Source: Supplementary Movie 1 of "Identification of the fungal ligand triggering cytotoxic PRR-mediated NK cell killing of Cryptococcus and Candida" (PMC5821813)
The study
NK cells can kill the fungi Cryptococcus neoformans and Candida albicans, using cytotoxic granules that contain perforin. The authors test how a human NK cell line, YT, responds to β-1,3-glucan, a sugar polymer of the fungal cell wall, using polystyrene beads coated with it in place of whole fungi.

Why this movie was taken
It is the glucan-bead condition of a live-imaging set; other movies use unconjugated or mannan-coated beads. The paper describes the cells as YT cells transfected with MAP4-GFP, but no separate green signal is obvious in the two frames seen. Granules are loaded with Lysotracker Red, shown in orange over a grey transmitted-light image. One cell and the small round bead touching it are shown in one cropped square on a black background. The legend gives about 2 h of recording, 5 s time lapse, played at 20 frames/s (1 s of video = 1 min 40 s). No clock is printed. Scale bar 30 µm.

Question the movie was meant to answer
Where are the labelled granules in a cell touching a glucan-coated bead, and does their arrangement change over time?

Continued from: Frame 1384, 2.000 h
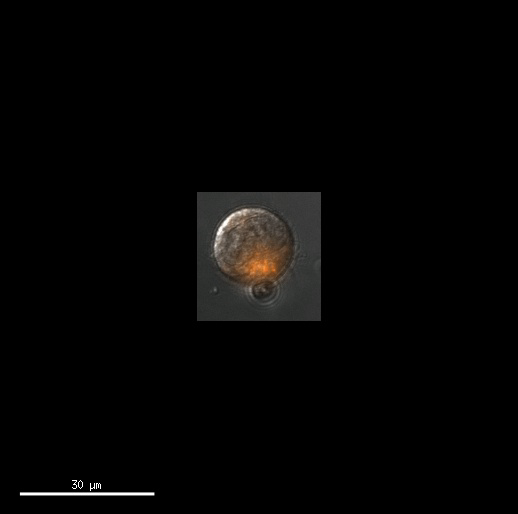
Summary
NK cells kill by drawing perforin-containing acidic granules along microtubules to the MTOC, which then turns toward the target. This is known from other work (PMC9088006); neither the MTOC nor perforin is visible here, and it is not known whether dynein is needed for this against fungi (PMC5225108). The YT cell touches the glucan bead from the start, with Lysotracker-labelled granules spread along one flank, the main cluster about 12 µm from the bead's centre. Until 0.430 h, granules gather and disperse within minutes, 60–80° off the bead's direction, while the cell leans in, withdraws and re-engages, probably through cortical contractility and weak adhesion. Between 0.430 and 0.907 h they gather more tightly and turn to within about 20° of the bead, although the body ends no closer to it. By 1.050 h they face it almost directly, with the presumed nucleus opposite. This alignment persists through about seven minutes of lost or narrow contact after 1.280 h. The cell engages deeply by 1.497 h. Small granules visit the bead's rim several times, most clearly before and at 1.935 h, but none stays. At 2.000 h a broad band remains about 5 µm away. No clear membrane cup forms.

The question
Yes, the arrangement changes: granules go from scattered along a flank (0.000, 0.187 and 0.430 h) to concentrated on the bead-facing side (1.280 and 2.000 h). Their centre shifts from about 1–2 µm to about 5 µm toward the bead within the cell. The movie answers this descriptive question clearly for one cell, but only partly shows true polarization. Approach and withdrawal of the body explain some distance changes, whole-cell rolling could explain the new orientation, and focus affects how compact the granules look. Stable docking is not shown, since the contact signal at 1.935 h vanished within about a minute. In the paper's control movies, where the MTOC is visible, granules also gather around it. They end mainly on the side away from an unconjugated bead, and with mannan beads they stay near the cell's centre or slightly away. Sustained facing is thus seen only with glucan among these three single cells, too few to establish cause. Release was not measured.

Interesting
First, the granules gather and disperse repeatedly before staying gathered. Gathering alone is not specific to glucan, because the control cells show it too; in NK cells generally convergence precedes commitment to killing (PMC9088006). Dynein and kinesin may compete, with glucan signalling needed mainly for orientation. Confidence is moderate to low because focus changes can mimic gathering. Fast 3D imaging, with dynein or kinesin inhibited, would test it.

Second, the presumed nucleus and granules keep similar relative positions as the granule side turns toward the bead, mostly between 0.430 and 0.907 h and finishing by 1.050 h. The cell may roll as a unit, or the nucleus may turn with the MTOC. Confidence is moderate in the observation and low in the mechanism. Labelling the nucleus, MTOC and surface landmarks together would separate these.

Third, alignment persists when contact narrows or appears lost (1.050 h, and for minutes after 1.280 h), and no clear cup forms. Brief contacts may leave lasting polarity, or an unseen tether may maintain signalling. Confidence is high in persistence and low in cause. Membrane and actin labels, with the bead pulled away by optical tweezers, would test whether alignment outlives contact.

